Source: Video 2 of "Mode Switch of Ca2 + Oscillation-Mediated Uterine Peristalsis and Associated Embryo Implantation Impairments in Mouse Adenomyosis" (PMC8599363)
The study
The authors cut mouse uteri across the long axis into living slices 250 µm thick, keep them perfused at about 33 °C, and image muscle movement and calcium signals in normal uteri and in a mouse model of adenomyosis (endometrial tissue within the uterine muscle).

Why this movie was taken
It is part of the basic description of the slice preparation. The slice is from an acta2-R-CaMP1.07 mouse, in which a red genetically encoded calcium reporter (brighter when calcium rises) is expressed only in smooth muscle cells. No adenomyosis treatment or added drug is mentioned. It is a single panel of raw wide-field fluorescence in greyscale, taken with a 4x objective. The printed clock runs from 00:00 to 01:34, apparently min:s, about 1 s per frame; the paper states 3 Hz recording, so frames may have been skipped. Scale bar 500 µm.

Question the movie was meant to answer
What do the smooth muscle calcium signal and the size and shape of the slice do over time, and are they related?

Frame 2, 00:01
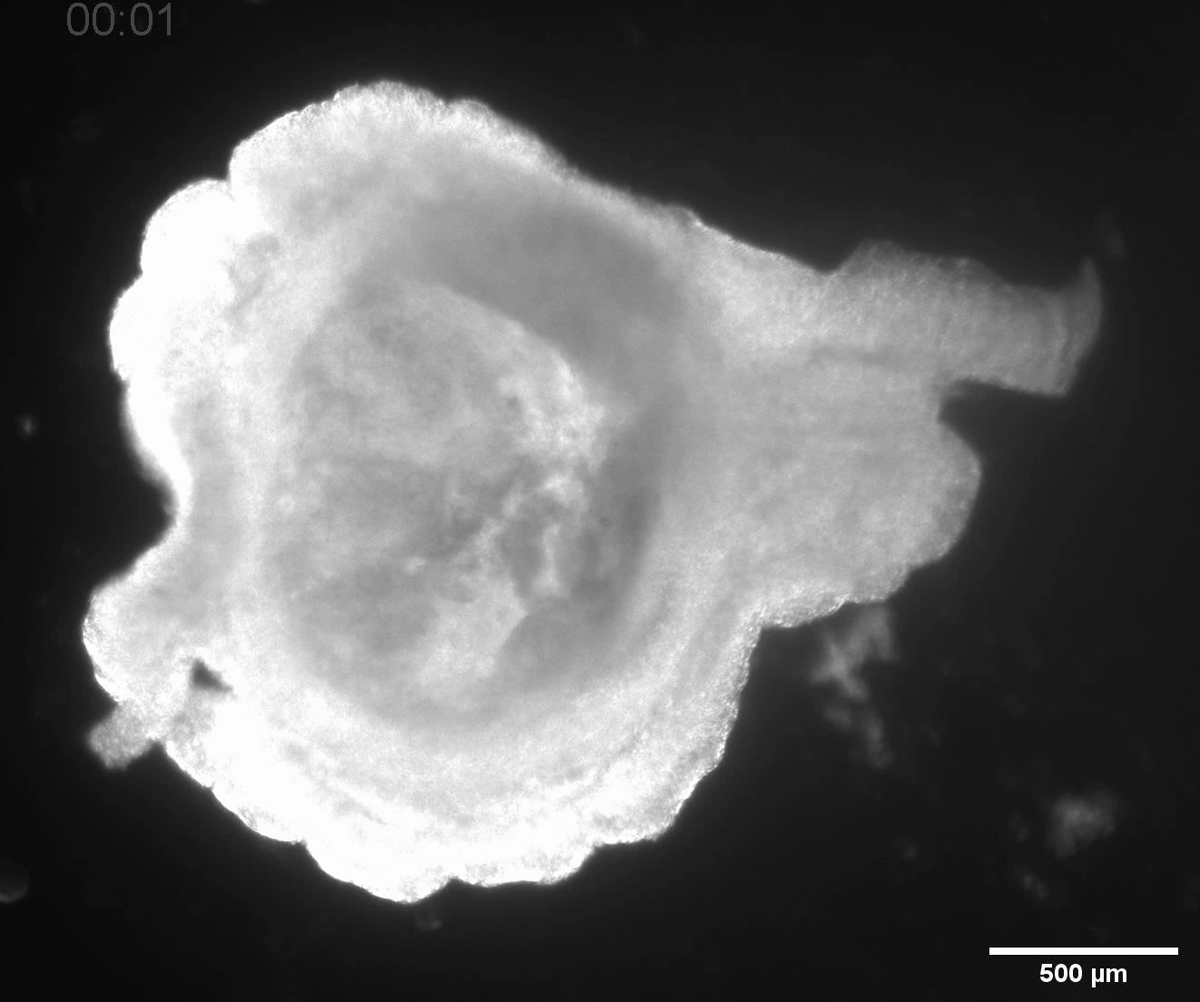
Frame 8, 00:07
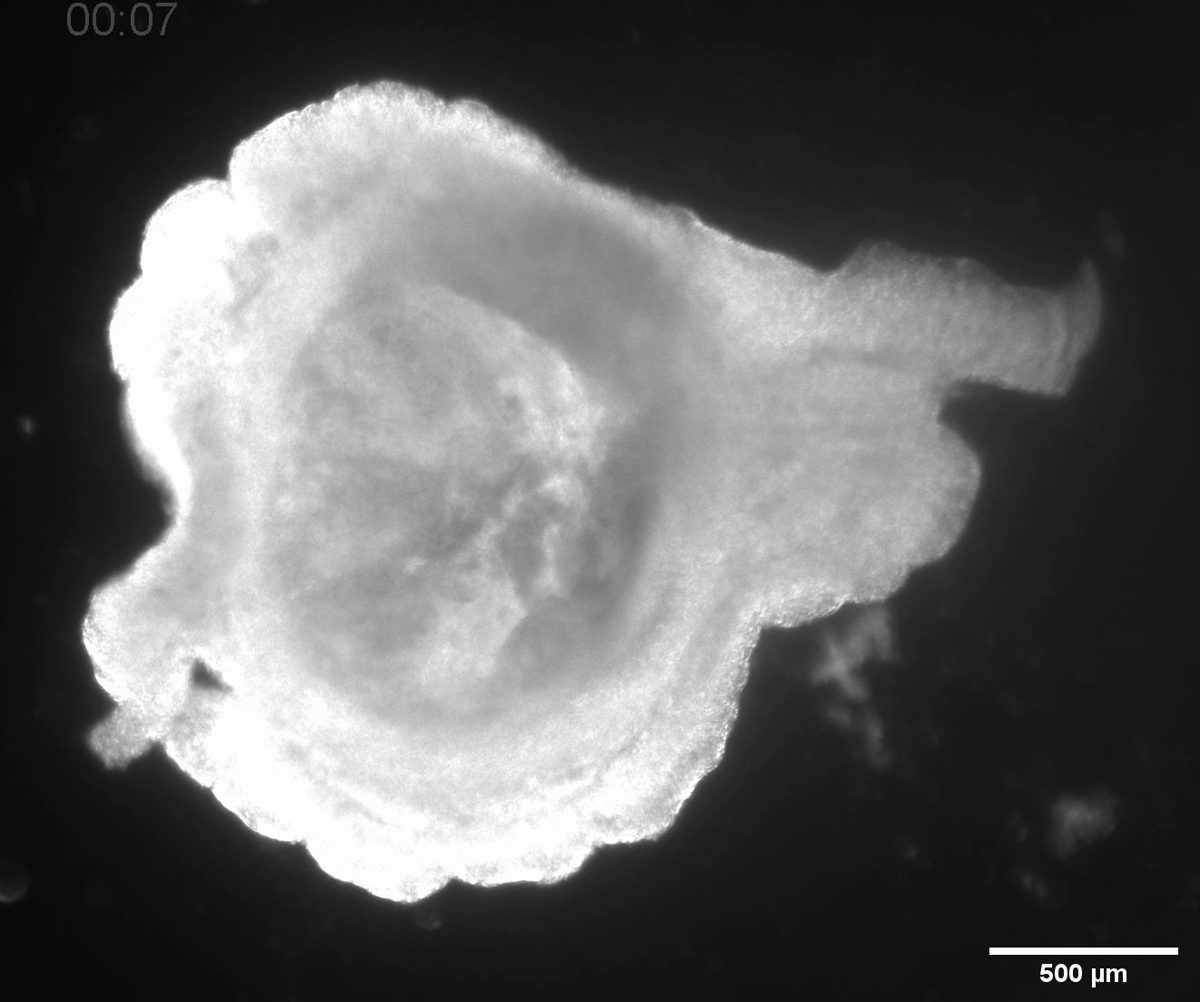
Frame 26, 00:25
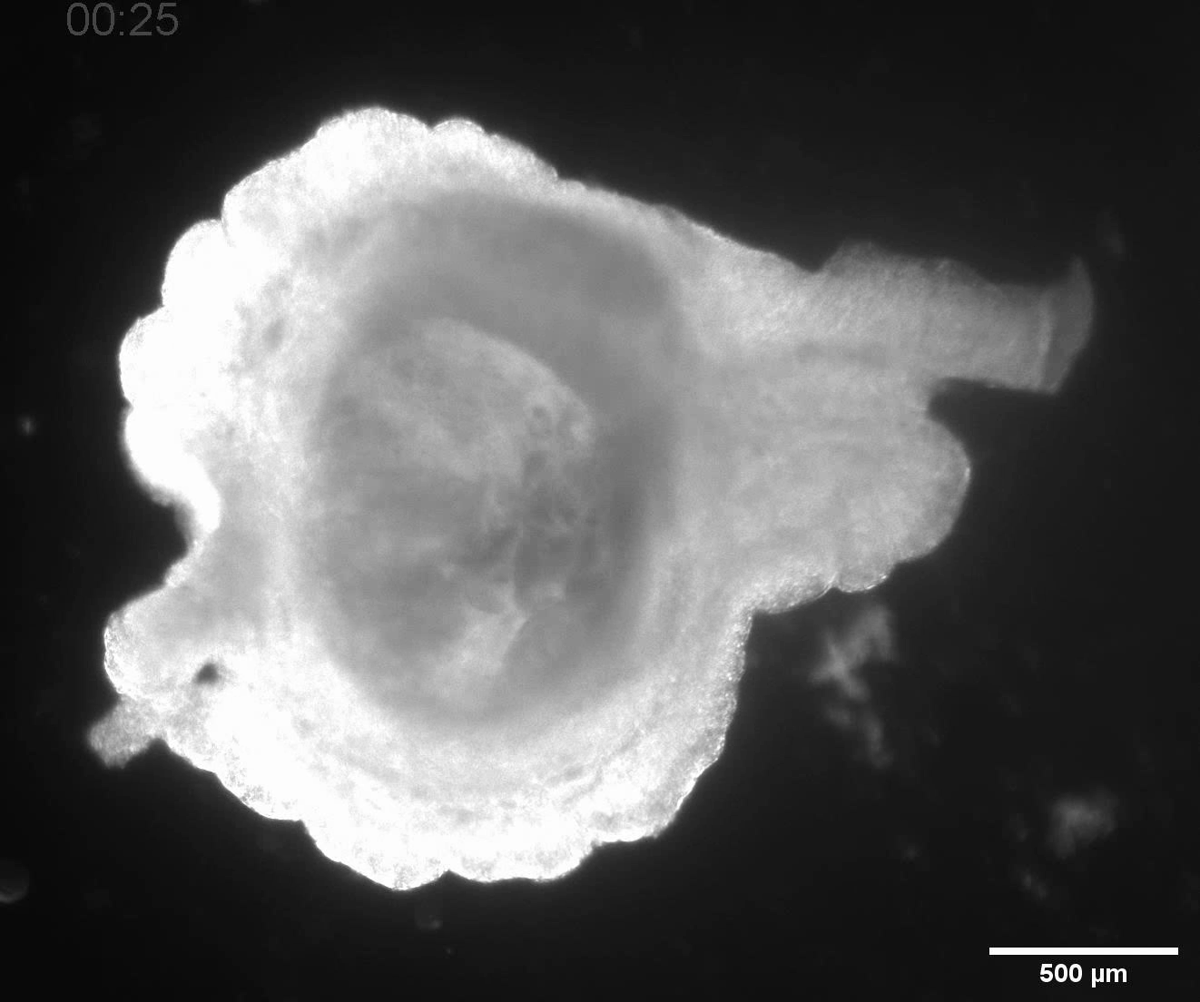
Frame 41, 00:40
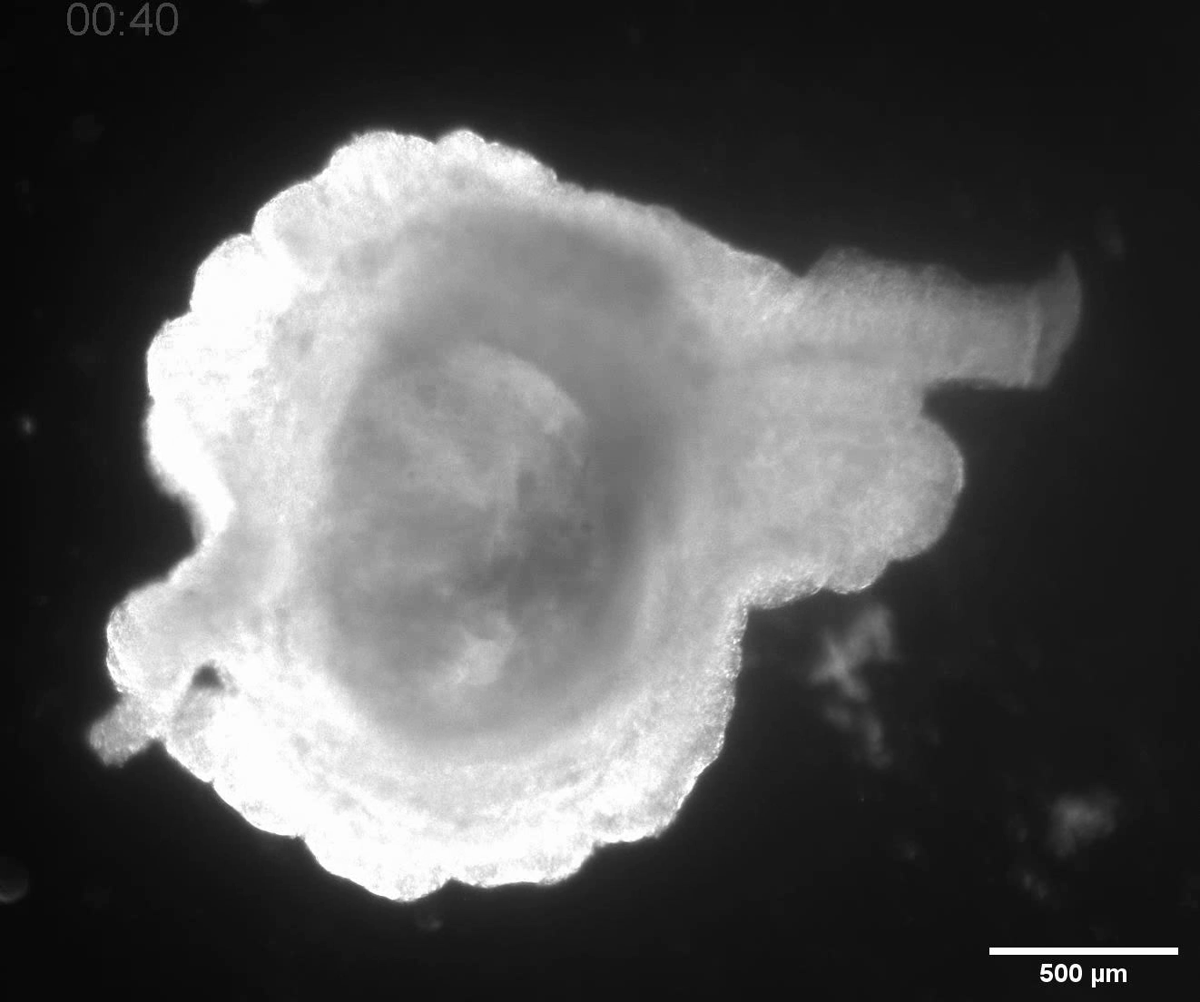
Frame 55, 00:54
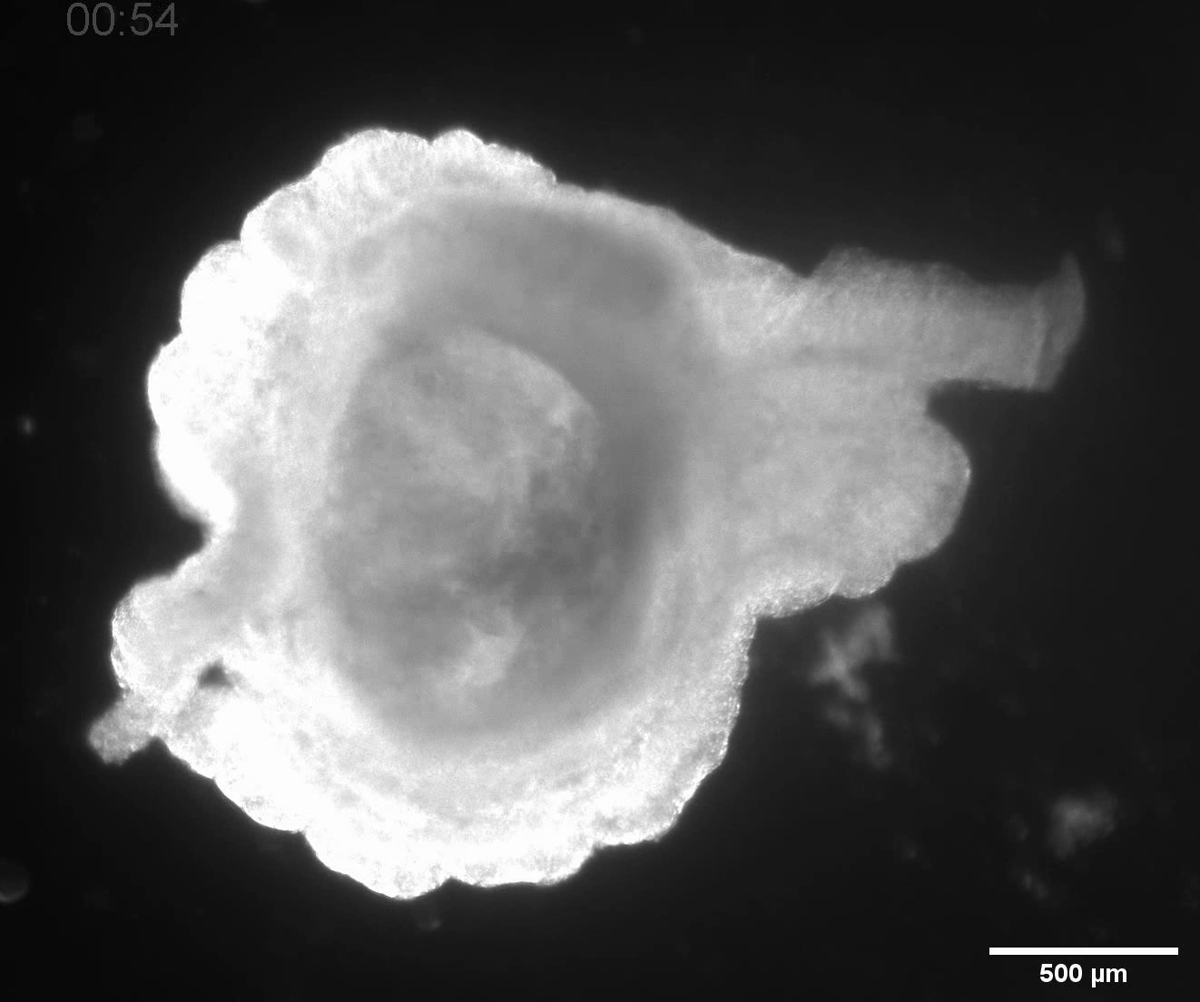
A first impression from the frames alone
The first contraction spreads slowly around the coat, while later twitches look synchronous. Seen: the wall beside the notch moves at 00:22, and the upper muscle and mesometrial side follow at about 00:24. The path along the upper coat is roughly 1 mm, so recruitment runs at about half a millimetre per second. In the later five-second twitches no travelling delay is resolved. Inference: the first event may spread by a slow route, such as intercellular calcium signalling, stretch activation or weak coupling of resting bundles, and later bursts then run through tissue that is already excitable. Action potentials in well-coupled myometrium usually travel faster than this, so the simple gap-junction spread in the notes may not fit the first event. One-second sampling and mechanical delay keep the speed approximate.

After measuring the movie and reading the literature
Uterine twitches in one slice change order
In one burst of one living mouse uterus slice, the first squeeze starts at one side and reaches the other about two seconds later, and in four of six later squeezes the wall that went first now goes about a second late; the file appears to show movement only, so the cause is untested.

Two tests that would settle this cannot be run: calcium timing in each wall segment, because this file has no usable calcium signal, and repetition, because it holds one burst of one slice. What follows is about wall movement.

The finding says the first contraction creeps around the coat while later twitches are synchronous, and infers a special slow route. The first half is there; the contrast mostly fails.

Nothing moves until frame 22. The left and upper-left wall then shortens first (22.3-22.7), the wall below the notch at about 23, the top at 23.5-24.6, and the upper right mostly at 24.2-25.1: roughly 0.5-0.9 mm/s, approximate at one frame per second. Half-maximum times in one tracking method show little left-to-right delay, so the onset travels more clearly than the force.

Of six later onsets, four (frames 30, 41, 46, 51) have the upper wall moving in by 5-17 pixels while the notch wall still moves out by 2-6, turning in one frame later; edge noise is 0.16 pixel. Frame 36 is partial and frame 58 near-synchronous. The wall below the notch trails by 0.9-1.4 s in all six settings; the methods disagree on which upper segment leads. Both walls were relaxing just before those twitches, so the notch wall may simply relax longer.

In the calcium movies, Video 6 spreads in 2.0, 1.1 and 1.3 s, starting at one side, then the opposite side, then near the first again. Video 1 spreads in 0.6, 0.6 and 0.7 s, near its frame limit, so any shift of origin there is weak. Video 4's first contraction appears within one second. A slow first event followed by synchronous ones was found in 0 of 3.

Best explanation, inferred at about 50%: ordinary propagated excitation whose leading site shifts. Passive mechanics or slow relaxation is a serious rival at about 30%. The special slow route is not excluded but has lost its main support.

A caution on the file: its area trace matches, by eye, the expanded trace of Fig 5A, a contraction recording that Methods put at 1 Hz, and not the R-CaMP figure with 160-260% rises. The legends appear shifted by one, and Video 6 is the likely R-CaMP clip.

In what I read the source paper gives no circumferential order; Figs 2-4, 6, 9 and 10 were not opened, and its text says each contraction repeats the same spatial change in another slice. No other paper was opened; search results show uterine propagation mapping is an established subject. The deciding test is calcium onset per sector across many bursts, with contraction blocked.

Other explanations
(a) Passive mechanics or slower relaxation of the notch wall, with no change of excitation order (about 30%). For: that wall shortened by about 10% in the first contraction and slowly lengthened through the burst; in the frame before each clear twitch both walls were relaxing. Against: it moves inward one frame later in each of the four. Not separable without calcium.
(b) The reader's slow special route for the first event only (about 10%). For: Video 6's first event is slowest (2.0 versus 1.1-1.3 s). Against: later twitches here keep a delay of about 1-2.5 s between early and late segments; Video 1 shows no slowing (0.6, 0.6, 0.7 s); Video 4 starts within a second.
(c) Tracking or sampling artefact (about 10%). For: methods disagree in detail and 1-s frames are coarse. Against: outline motion measured without flow shows the late notch wall at more than 10 times noise.

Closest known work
Nearest paper opened: PMC8599363 (the source). Same recordings; it gives area and mean calcium, and I found no spatial timing. What is left as new beyond it: the order of wall movement in one burst. No other paper was opened. Seen only as search results: PMC10973447 (electrical maps of non-pregnant rat uterus in vivo; same: bursts mapped in non-pregnant uterus; differs: electrical, whole horn); PMC12949145 (rat uterine electrical properties over the oestrous cycle); PMC6882407 (gravid rabbit uterus video strain maps; abstract describes radial and longitudinal propagation and randomly distributed contraction patches; differs: pregnant, whole organ); PMC7376519 (propagation in ex vivo human uterus); PMC6046083 (pacemaker zones in pregnant rat uterus). That uterine bursts can start at varying sites is general knowledge, not checked against an opened paper.

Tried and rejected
Brightness in the moving tissue frame as a calcium trace: changes of only a few percent, no consistent muscle rise. Polar-sector strain: badly behaved near notch and stalk, replaced by arc-length segments. Segments 6 and 8-11 moved too little or correlated too inconsistently for lags. Cross-correlation lags inside calcium bursts of Videos 1 and 6 wrapped between cycles, so only event half-rise times are used. Speed in Video 6 was not computed because no scale is given.

